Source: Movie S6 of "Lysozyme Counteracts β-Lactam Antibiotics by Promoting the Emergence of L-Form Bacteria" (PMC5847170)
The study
The authors examine how antibiotics that block cell wall synthesis, and enzymes that degrade the wall, affect bacteria kept in osmoprotective (isotonic) medium, where loss of the wall need not burst the cell. They ask under what conditions bacteria grow with a wall, die, or enter the wall-deficient "L-form" state.

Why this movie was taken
It follows Staphylococcus aureus (strain RN4220, wild-type) exposed to both penicillin G, which inhibits wall assembly, and 2 µg/ml lysostaphin, an enzyme that cuts S. aureus peptidoglycan. Companion films show the strain with no additions and with penicillin G alone. Exponentially growing walled cells were placed in a glass-bottom dish under a thin layer of NB/MSM (sucrose-containing medium) with 0.2% agar at 30°C. Single panel, phase contrast, no fluorescent marker. One image every 5 min; the number at top right is elapsed time in minutes (0 to 440). Scale bar 5 µm.

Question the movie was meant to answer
What happens to the appearance, shape and growth of S. aureus cells over time when penicillin G and lysostaphin are present together?

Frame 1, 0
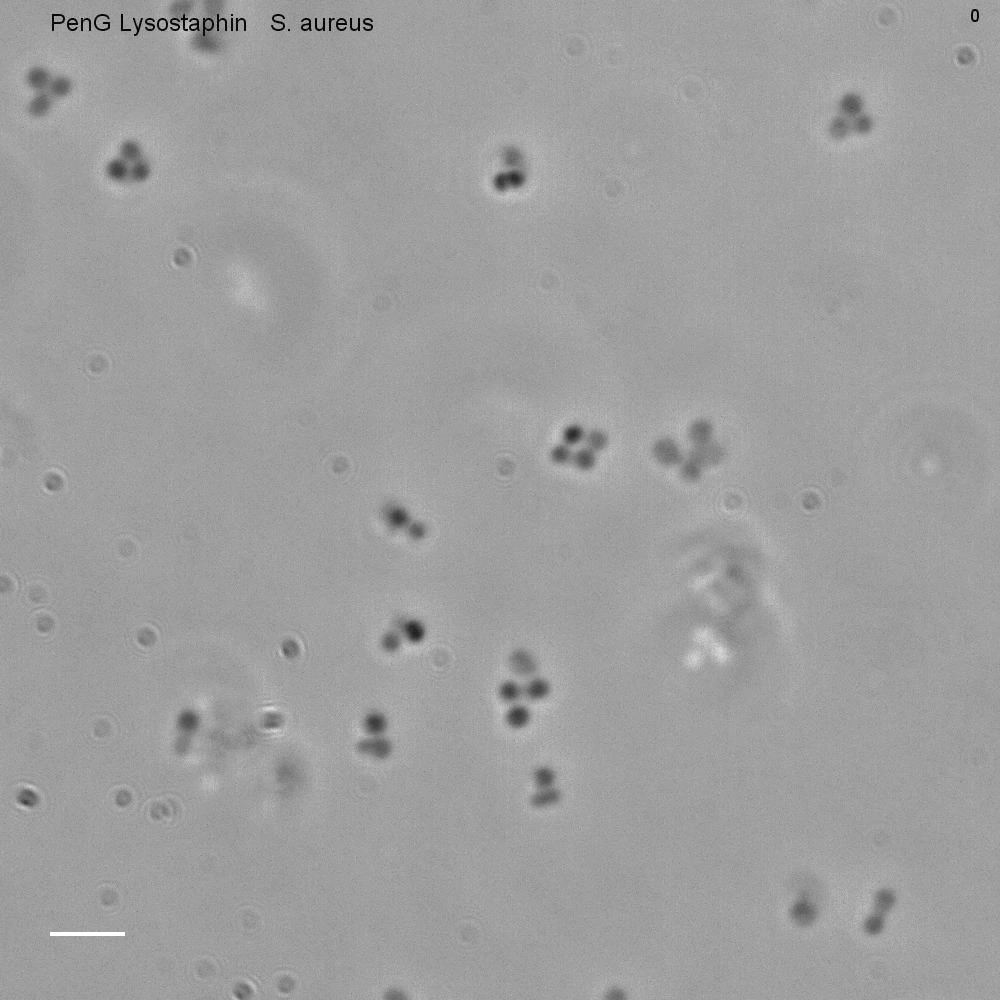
Staphylococcus aureus is a roughly 1 µm sphere that keeps its shape and survives its turgor because a thick, cross-linked peptidoglycan shell surrounds the membrane. Penicillin-binding proteins build this wall, mostly at the division septum, and hydrolases then split it so that daughters separate. Successive division planes lie at right angles and daughters stay attached, which gives the pairs, triads and tetrads seen here.

The two agents attack both sides of this balance. Penicillin G acylates the penicillin-binding proteins and blocks cross-linking of new wall, while lysostaphin cuts the pentaglycine bridges in wall already made. The sucrose medium lowers the osmotic difference across the membrane, so a cell stripped of its wall need not burst. The experiment asks whether such cells die, persist or grow as L-forms.

At time 0 the cells still look walled: they are compact, round, phase-dark cocci of about 1.5 µm in tight groups, and a few closely apposed or elongated ones were probably dividing when the drugs were added. Some cocci are paler and slightly broader than their neighbours, even within one cluster. That could be early loss of density or swelling, but cells lying out of the focal plane would look similar, so one frame cannot decide.

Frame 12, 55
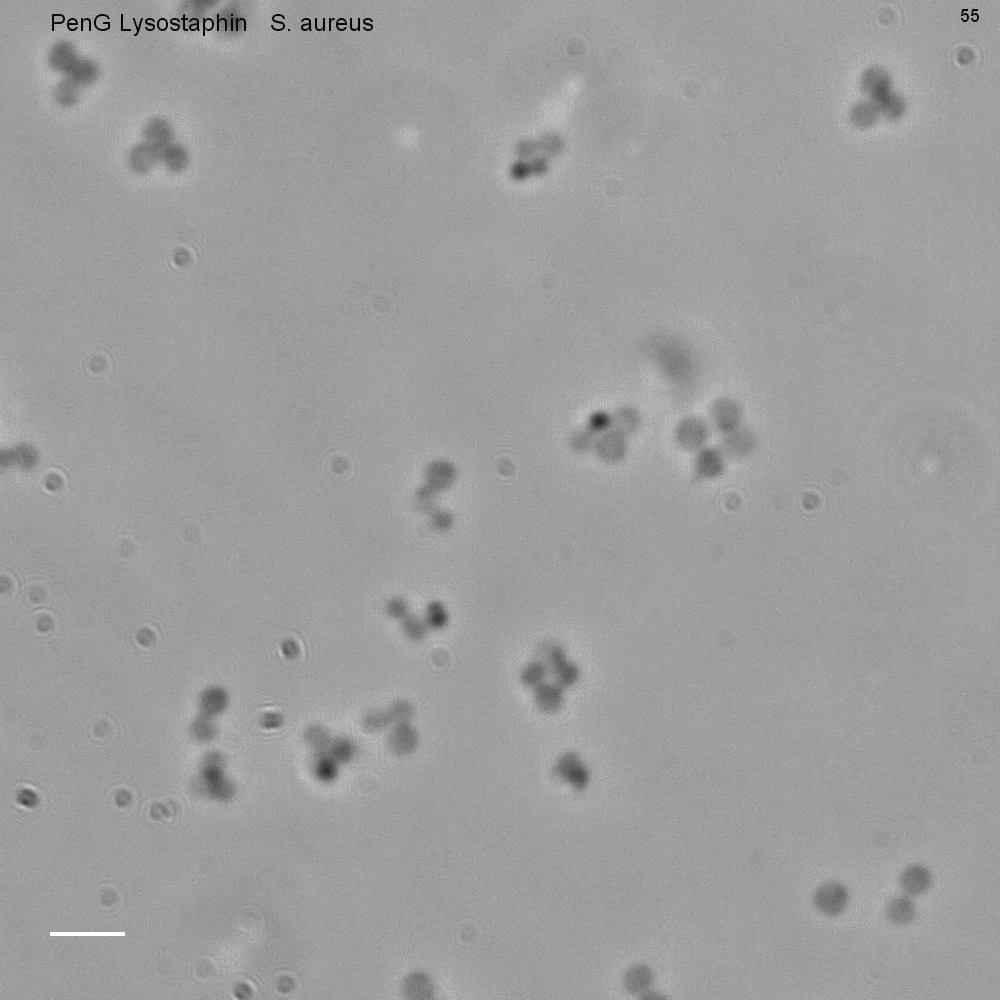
The cocci are swelling while keeping their membranes intact, as expected if the wall is giving way faster than it can be rebuilt. The solitary coccus near the lower right widens from about 1.8 to 2.3 µm, which roughly doubles its volume if it is a sphere, and many clustered cells broaden and pale gradually. Lysostaphin probably cuts the load-bearing cross-links while penicillin G prevents their replacement, so residual turgor stretches the envelope. The solitary coccus's total phase darkness, a rough proxy for its dry mass, rises by only about a fifth meanwhile, so most of this early swelling is probably water diluting the cytoplasm.

The response is uneven: one small, dark coccus in the upper tetrad barely changes while its neighbours expand. In the tetrad beside it, one coccus draws out to a point by about 15 min and keeps it, perhaps where its wall yields locally, although a remnant attached to it would look similar. Walls therefore probably fail at different rates and places, though focus may exaggerate this. Most groups hold together, so some wall or other attachment probably persists. I see no clear lysis or L-form-like budding, and the additional clusters settled in from the medium, so they are not evidence of proliferation.

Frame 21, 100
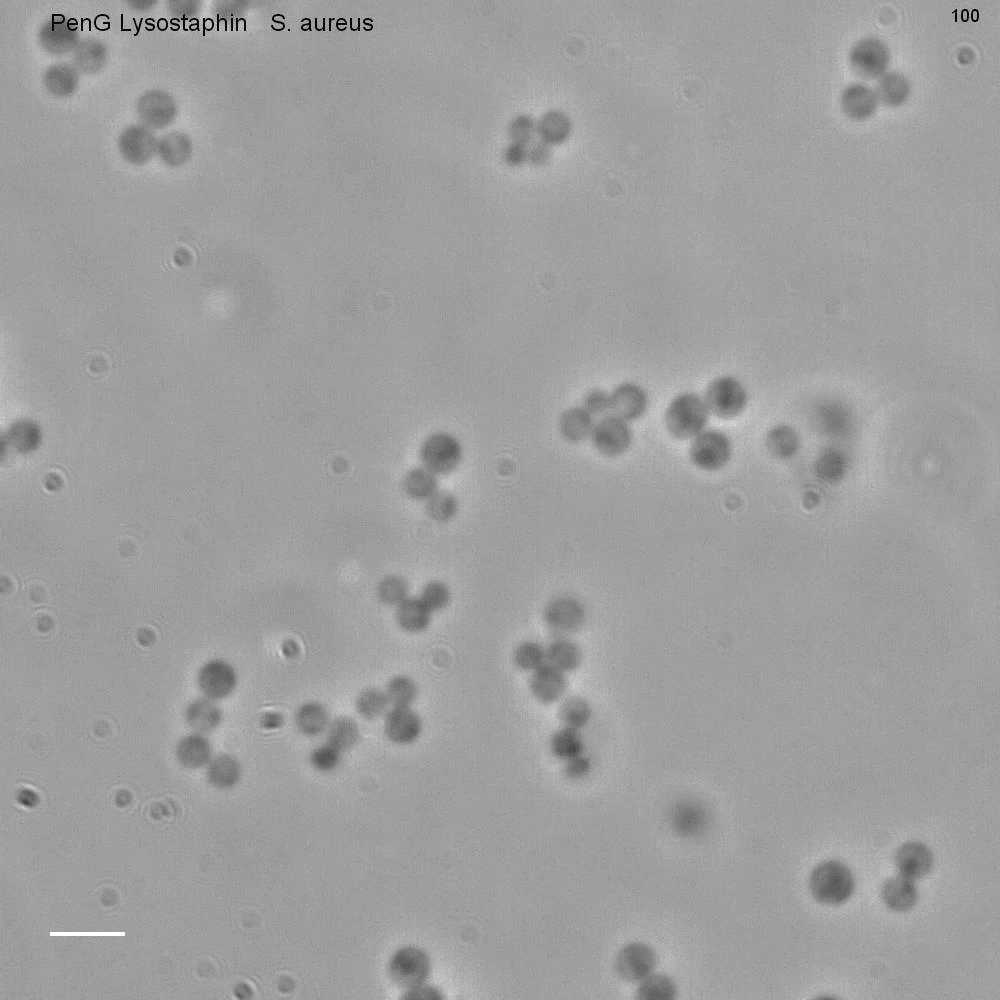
The cocci keep enlarging without dividing, and most are now smooth, discrete spheres. The solitary coccus widens from about 2.3 to 3.1 µm, more than doubling its volume again, yet stays dark. Its total phase darkness now doubles along with its volume, whereas water uptake alone would pale it, so after the early dilution continued synthesis of membrane and cytoplasm probably drives the growth. The rounding fits an envelope whose wall no longer constrains it, and the pointed coccus has become a smooth sphere by 65 min, although phase contrast cannot show whether any wall remains.

The small, dark coccus in the upper tetrad has paled and expanded slightly, which suggests delayed wall failure rather than resistance. In the neighbouring tetrad, a pale cell vanishes between 60 and 65 min while three swollen sisters remain. This could be lysis, but detachment out of focus is possible. The triads remain triads, consistent with blocked septation; blurred cells settling into focus explain the apparent newcomers. I see no budding or fragmentation, so this is enlargement, not L-form proliferation.

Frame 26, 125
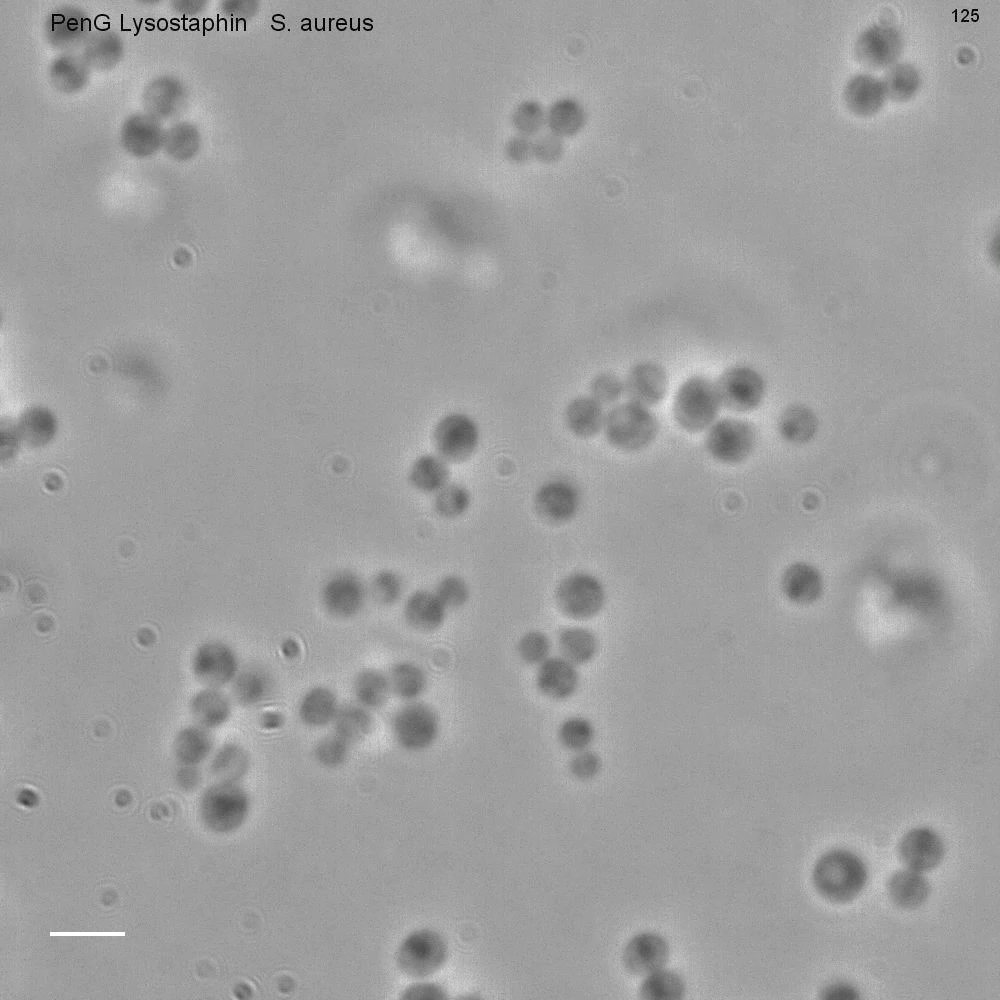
The cocci keep growing without dividing. The solitary coccus near the lower right widens from about 3.1 to 3.7 µm, adding some 70% to its volume if spherical, and stays dark at its rim, so membrane and cytoplasm synthesis probably continue while septation remains blocked. Its new pale centre, faint at 110 min and clear by 115, could be an internal vacuole formed by excess membrane folding inward. A thick sphere can also look pale-centred in phase contrast, so this is not settled.

Some envelopes now look soft. In the lower central group, one cell becomes angular where it faces its neighbours, as expected if little rigid wall remains, though partial overlap could mimic this.

Attachments are loosening too: a cell leaves the lower chain between 105 and 110 min, and a blurred body beside it suggests detachment rather than lysis. That makes detachment more plausible for the earlier vanished cell. Several large cells appear abruptly between 120 and 125 min, too fast for growth; they drifted in. I see no L-form proliferation.

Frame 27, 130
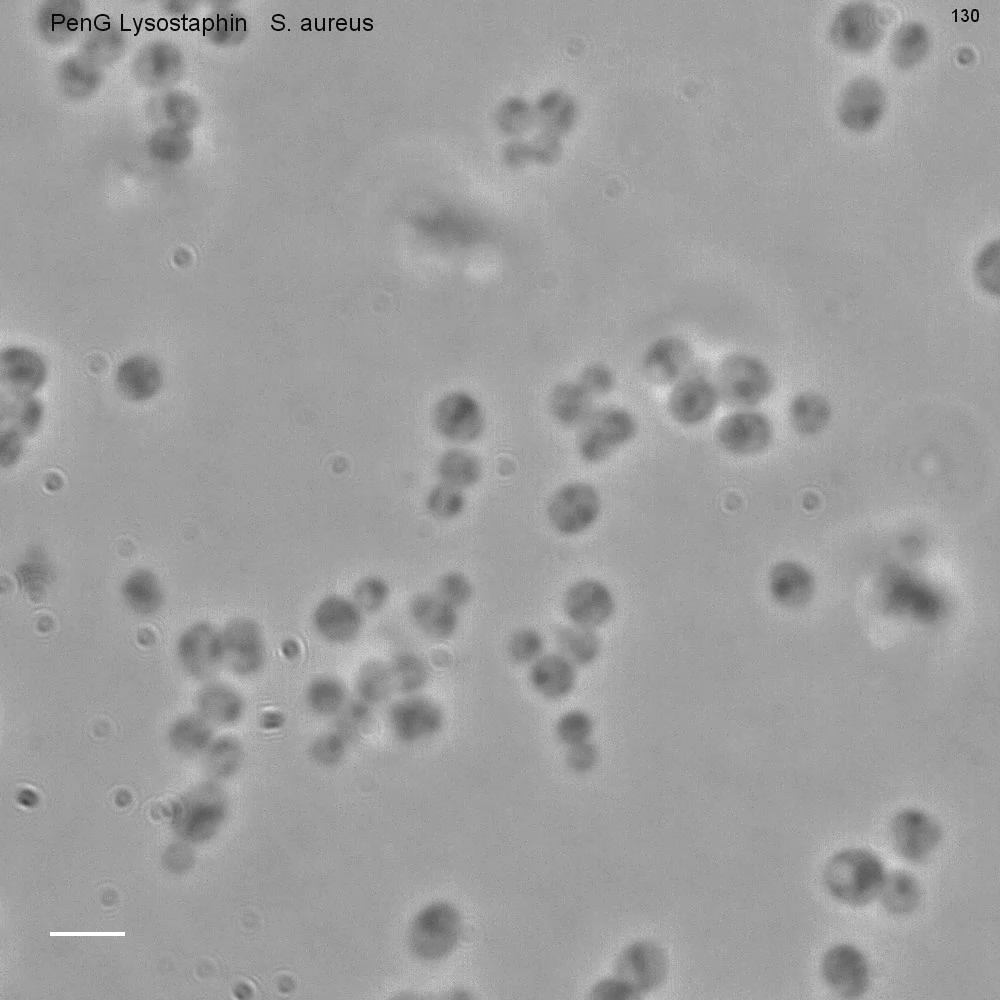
The cells are losing the rigid, spherical form a wall imposes, and their old groupings are coming apart. Within five minutes the upper right triad opens gaps between its members and other clusters rearrange, while specks on the glass stay put. The cells themselves therefore moved, probably because lysostaphin has cut the wall joining sisters, so that slight fluid motion can now shift them.

Several cells become oval or lobed. One large, round cell in the upper central group appears as a two-lobed body, and a round cell in the lower central group turns irregular. This fits a soft, membrane-bounded cell deforming, but so many simultaneous changes may partly reflect overlap or motion blur, so I would not call it division.

The solitary coccus widens to about 4.1 µm. Its pale region is now larger and off-centre, with dark cytoplasm pushed aside, which favours a vacuole over the thick-sphere optical effect. Newly sharp single cells settled or drifted in.

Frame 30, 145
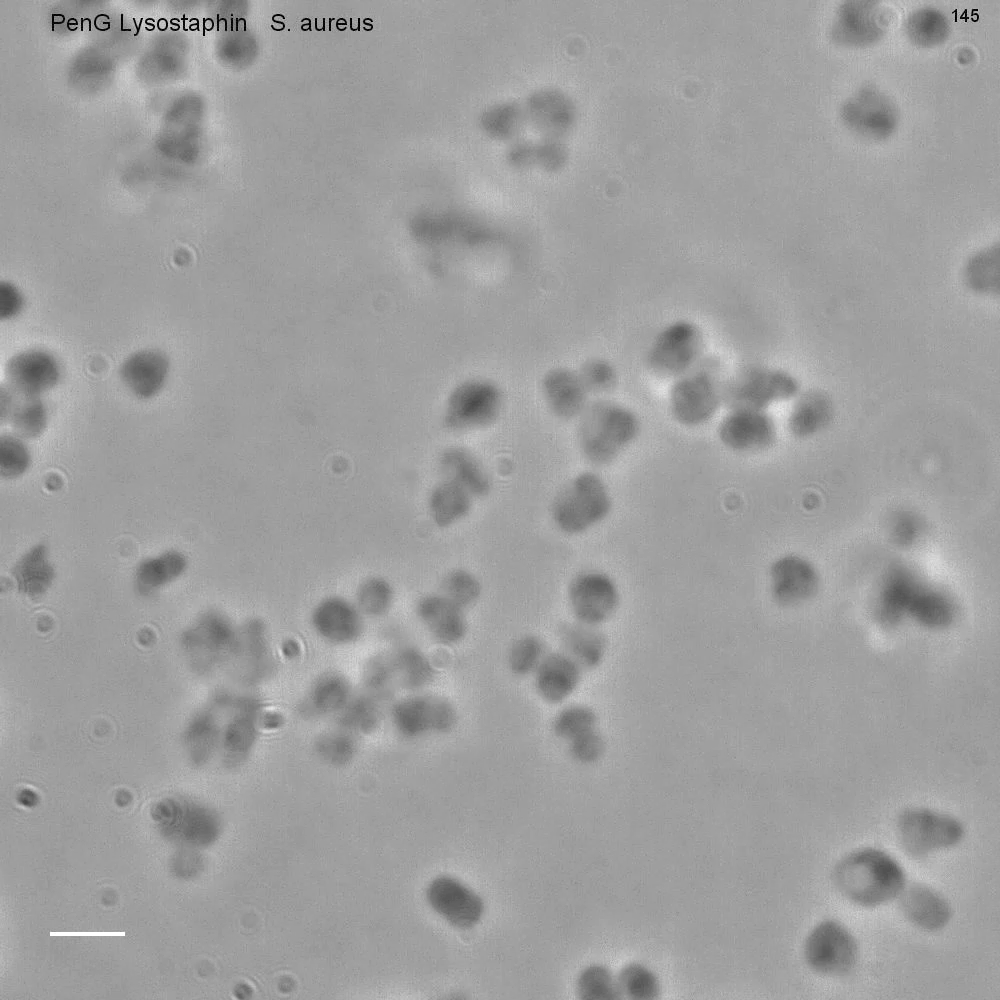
The cells now deform as soft, membrane-bounded bodies. A round, isolated cell above the lower-left cluster draws out by 140 min into a two-lobed body narrower than the original sphere, and still has that shape at 145. In the lower central group, one cell gradually pushes out a broad lobe, while the upper neighbour of the vacuolated cell becomes pear-shaped. Because these shapes persist or progress over successive frames, motion blur, which I raised at 130 min, is now a weaker explanation.

Reshaping without obvious swelling implies more surface than a sphere of that volume needs. In L-forms of other bacteria, excess membrane synthesis drives such deformation and scission without the normal division machinery, and that is probably beginning here. Sister cells separating along an old septum, or rotation of already elongated cells, could look similar. I see no unambiguous scission, so proliferation is not yet shown. The vacuolated cell becomes oval but keeps its pale compartment.

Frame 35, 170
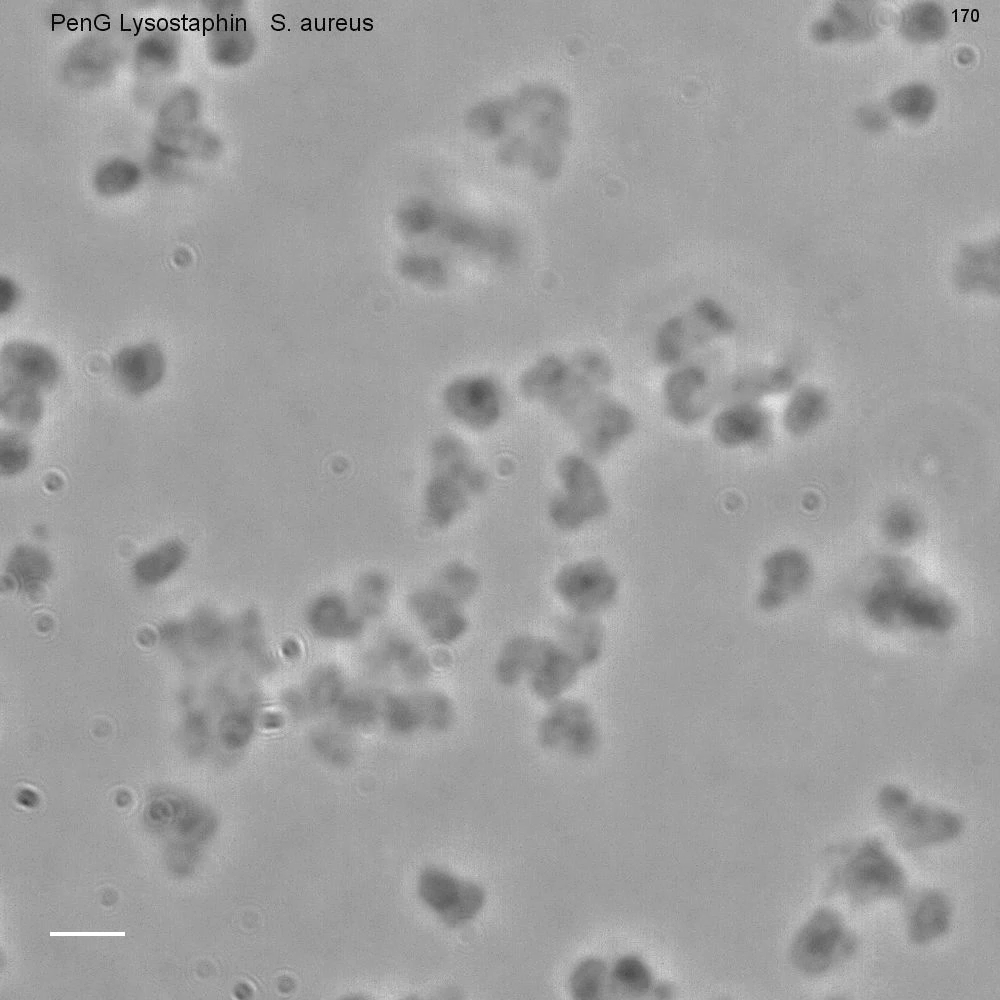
The wall-free bodies are now reshaping actively, and one moves most of its contents into a new lobe. The isolated cell near the upper right becomes lobed by 155 min and pushes out a small, dark knob by 160. Between 165 and 170 min the knob becomes a dark body about 2.7 µm wide, while a pale body about 1.6 µm wide remains where the parent stood. Cytoplasm probably surged through a neck, either because surplus membrane made the shape unstable or because a protoplast slipped out of remaining wall. In B. subtilis, emergence of an L-form from its wall depends on wall-cutting autolysins (PMC10272550), a role lysostaphin could fill here. A thin tether could still join the two bodies, so scission is not proven.

Other cells extrude lobes: the single cell left of the blurred right-hand cluster grows a small bud, the pear-shaped cell extends its narrow end, and the oval cell near the centre bends into a kidney shape. Deformation need not lead to division: the two-lobed cell above the lower-left cluster loses its waist and becomes a short rod.

The vacuolated cell abruptly loses its pale compartment between 145 and 150 min, then persists as a dark, irregular body. Faint strands remain beside it where the compartment had been, as a torn membrane would leave, so the vacuole probably burst outward, although rotation could contribute.

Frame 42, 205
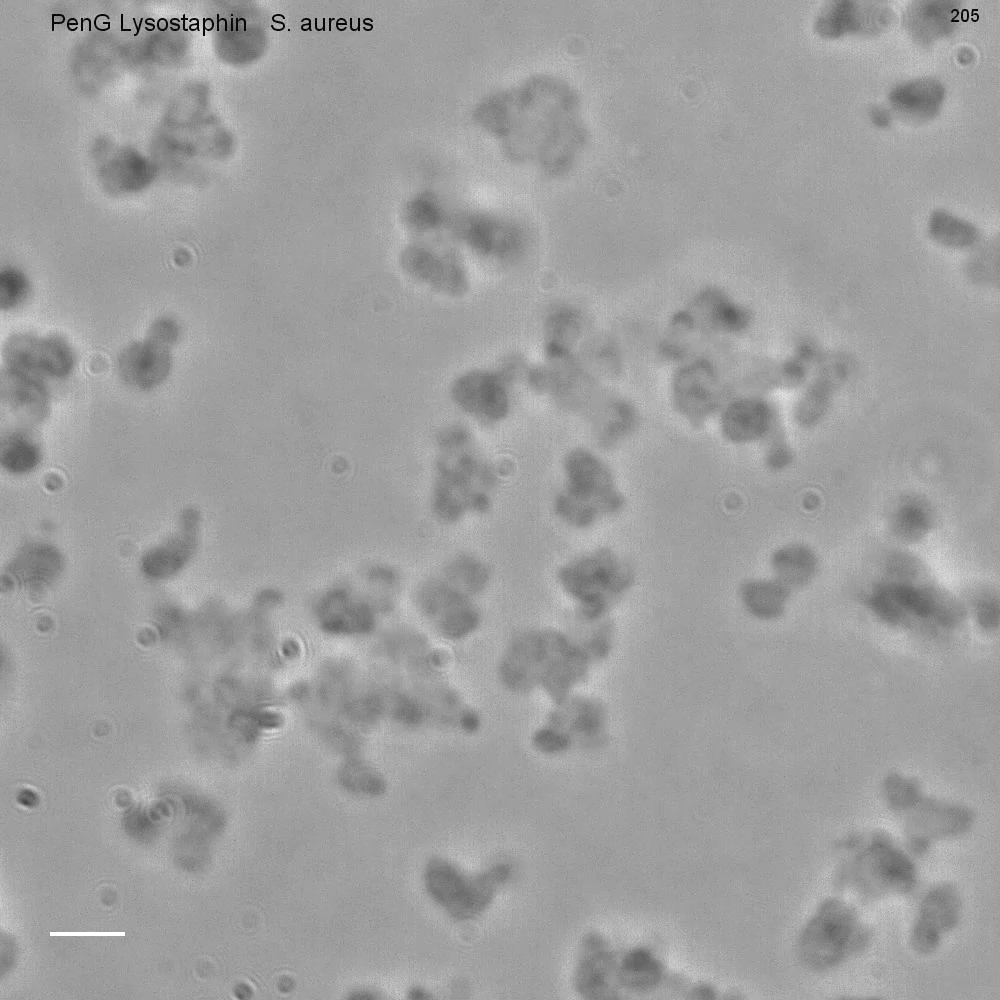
The wall-free cells are now budding across much of the field, fitting L-form-like growth in which surplus membrane is drawn into protrusions without a septum. The single cell left of the blurred right-hand cluster shows this best: its small bud makes a dumbbell by 180 min and is nearly as large as its parent, about 3 µm, by 205. The parent shrinks little and the pair's area grows by some 40% from 165 min, so the pair has probably gained volume, with cytoplasm filling the bud through a neck that still appears to join them.

The isolated cell at the left has put out a round bud, the short rod has extended a bent tube, and a cell in the right-hand cluster draws its pointed edge into a stalked bulb between 190 and 205 min. Several clusters broaden into masses of small lobes, where overlap hides whether lobes are separate cells.

The pale remnant near the upper right shrinks from about 1.6 to 1.2 µm while its dark partner enlarges beside it, as though it were still draining through a neck, so scission there now looks less likely. Extrusion is clear; completed division is not.

